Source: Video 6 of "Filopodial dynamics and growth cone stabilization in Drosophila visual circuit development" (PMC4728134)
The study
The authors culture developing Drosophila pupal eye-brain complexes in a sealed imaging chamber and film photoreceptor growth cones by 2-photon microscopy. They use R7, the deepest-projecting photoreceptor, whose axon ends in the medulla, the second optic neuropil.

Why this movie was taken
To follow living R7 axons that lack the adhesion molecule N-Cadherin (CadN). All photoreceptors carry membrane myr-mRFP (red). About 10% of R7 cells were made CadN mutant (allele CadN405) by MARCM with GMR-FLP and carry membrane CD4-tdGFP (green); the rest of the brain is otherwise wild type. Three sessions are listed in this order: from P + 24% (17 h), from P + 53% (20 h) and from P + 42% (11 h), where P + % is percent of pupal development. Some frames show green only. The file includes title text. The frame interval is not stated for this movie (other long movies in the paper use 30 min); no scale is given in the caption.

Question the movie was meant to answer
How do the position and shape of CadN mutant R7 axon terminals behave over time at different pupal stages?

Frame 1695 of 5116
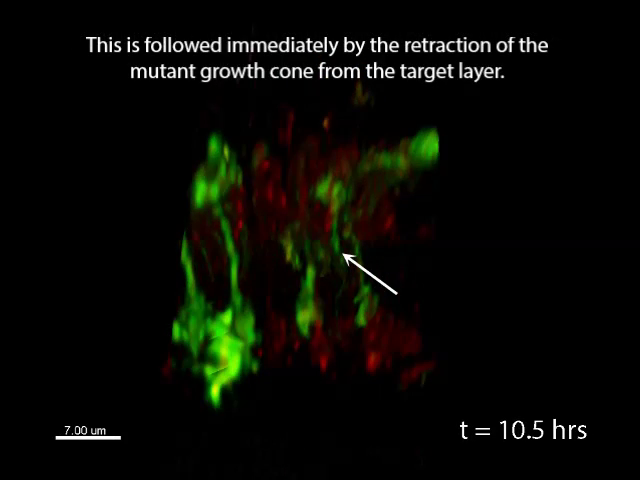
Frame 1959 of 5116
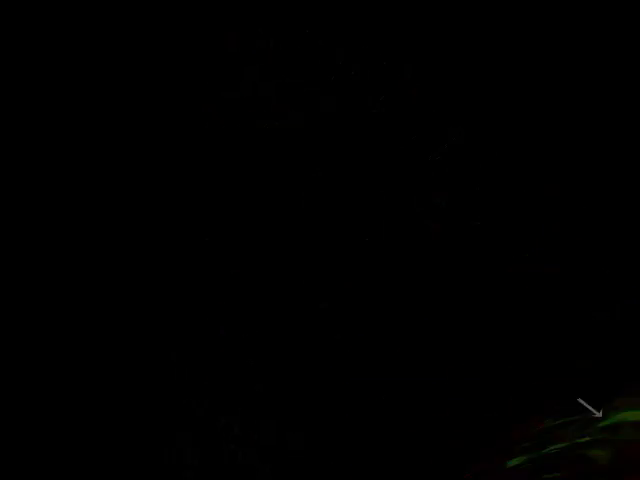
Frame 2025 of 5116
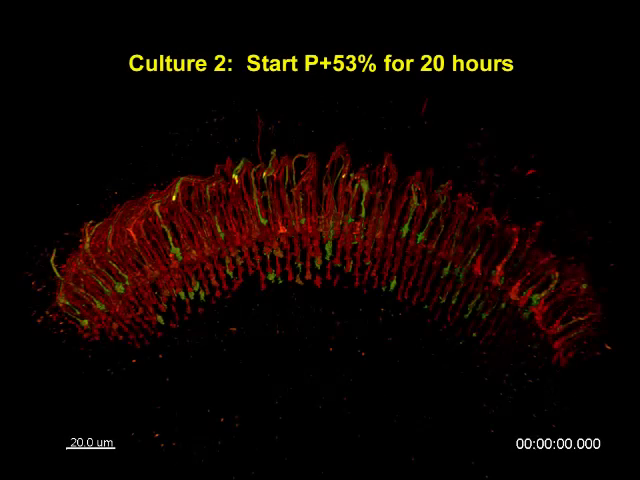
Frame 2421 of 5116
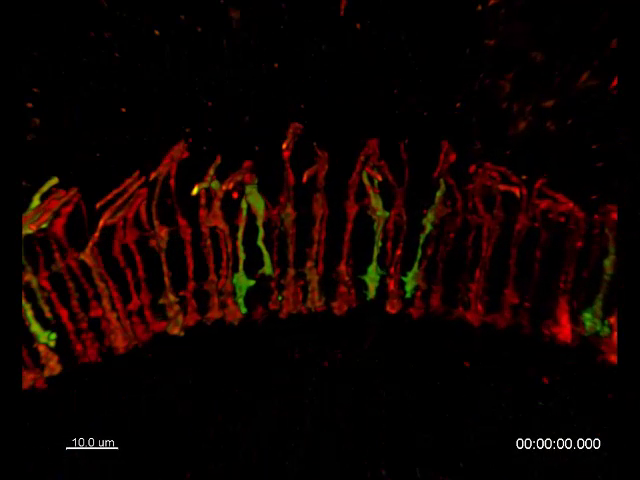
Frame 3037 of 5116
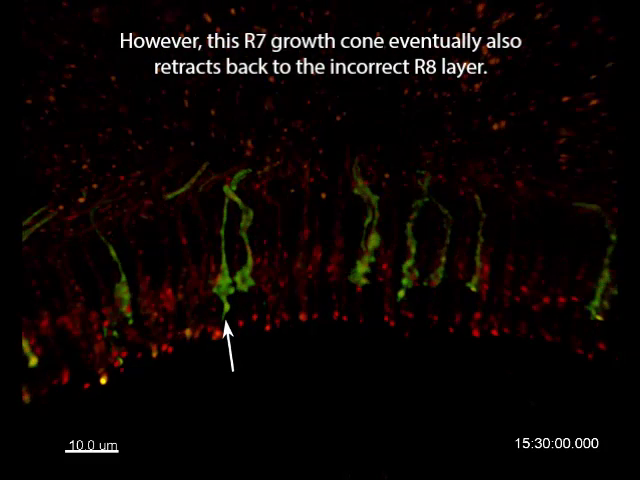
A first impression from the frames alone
A thin tether may stay in the column after 'retraction', so jumps between layers may be membrane moving along a persistent thread. In frames: faint CD4-tdGFP threads run below the retracted tip toward the R7 band for hours (1695, 1724, 1868). In the third culture a very thin beaded process reaches target depth (4654), and a thicker link is seen by 6 h (4740). Inference: some axons may never fully let go. A near-invisible thread could be left as a track, with the visible ending filling and emptying along it. This would explain why return is so fast and why a full retreat and return takes only a few hours. New filopodia finding the path afresh remain possible, and the early and late axons are different cells.

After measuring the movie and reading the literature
Returning fly axons show no visible thread ahead
One fly nerve ending that let go of its target kept a faint strand below it for eight hours, but in the two endings filmed growing back the path ahead was mostly empty, so the strand was not shown to act as a track.

R7 axons lacking N-Cadherin reach the right layer, collapse, retract and sometimes return. The proposal was that a hidden thread stays behind and serves as a track. The tests that would settle this (minute-scale imaging with a brighter label, cutting the thread, 3D tracing) cannot be run on this rendered movie. What can be asked is whether the path is visibly empty before a return.

Early axon (1 axon). A strand does remain. Below the retracted tip green stays at 25-62 for 8 h, against 1-5 in an empty gap. At depth the strand is separate from both bright neighbours at 13 of 13 time points examined, which counts against my first idea that neighbours supply it. But a continuous line to the target depth is clearly above background at only 11 of 17 points and absent at two. Attachment to the tip is not shown, and this axon does not return to its target while filmed. A leftover fibre or fragment is the best guess (about 60%).

Returning axons (2 axons). The jumping axon reaches depth three times. The corridor is empty before two of these visits; before the third the process had only partly withdrawn. Ahead of its tip at most 14% of rows carry signal at 9 time points, with weak spots at 4.5 and 5 h. The other axon has no signal ahead at 6 of 6 time points up to 2.5 h. The measurement would catch a thread about half as bright as the faintest one seen, but not one at a quarter.

Speed. Apparent shifts of 0.09-0.46 um/min lie below the paper's mean CadN filopodial speeds, so rapid return needs no track. However, mutant filopodia average only 0.9-2.3 um long, far less than a 13.7 um step, so these are exceptional extensions. What drives them is untested.

Limits. Hand-drawn paths, 30 min sampling, a clipped black level, and few axons.

Literature. The paper reports retraction and re-extension and mentions no leftover thread in the passages found. Regrowth along retraction fibres is known in other neurons (PMC3705140).

Conclusion: a faint strand below one retracted axon is real. That jumps run along a persistent thread is not supported in the two axons that return (new extension about 70%, reused tether about 12%), though a very faint thread is not excluded.

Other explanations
1. Persistent tether reused as a track (about 12%). For: deep strand for 8 h in 1 axon; partial withdrawal before 1 of 3 visits; faint spots ahead at 4.5-5 h. Against: breaks at 11 and 12.5 h; that axon does not return to its target while filmed; path empty before 2 of 3 visits in one returning axon and at 6 of 6 early points in the other.
2. Retraction fibre or fragment left but not reused (about 60% for culture 1). For: central strand separate from neighbours, in line with the tip at 9-12 h. Against: beads change at each step and the strand is brightest late, not steadily decaying.
3. Filopodia of neighbouring labelled cells projected into the column (about 35% for culture 1). For: branched threads at mid-depth from 13.5 h. Against: dark strips on both sides at depth; this lowered my earlier estimate.
4. Display artefact (<5% for the visible strand). Black clipping can hide a faint thread but not create one.

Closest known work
Nearest opened: PMC3705140, NG108-15 cells in culture. Same: retraction fibres are dragged behind a retracting neurite, and 're-growth along neurite remnants (retraction fibers)' is listed as a known outcome. Different: cell line and minutes, not fly R7 in the brain over hours. Left as new: only that one CadN R7 column kept a faint strand for 8 h. PMC4728134 (opened, source): same cells, retraction and re-extension; no leftover thread described. PMC3873376 (opened): states CadN and LAR are needed for R7 layer recognition; fixed tissue. PMC7067798 (abstract only): filopodial kinetics and partner choice. PMC6531543 (abstract only): regrowth along the old path after cutting, zebrafish.

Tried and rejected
Phase-correlation registration of culture 3 stopped on a print error and was replaced with hand-drawn paths. Automatic tip finding in a check was unreliable and not used. The P + 53% check failed because of red bleed-through. My first view that later culture 1 signal came mainly from neighbours was weakened by the flanked-gap test. The claim that return is ordinary filopodial growth was narrowed, because speed fits but length does not. Searches for the tether idea gave only general papers.

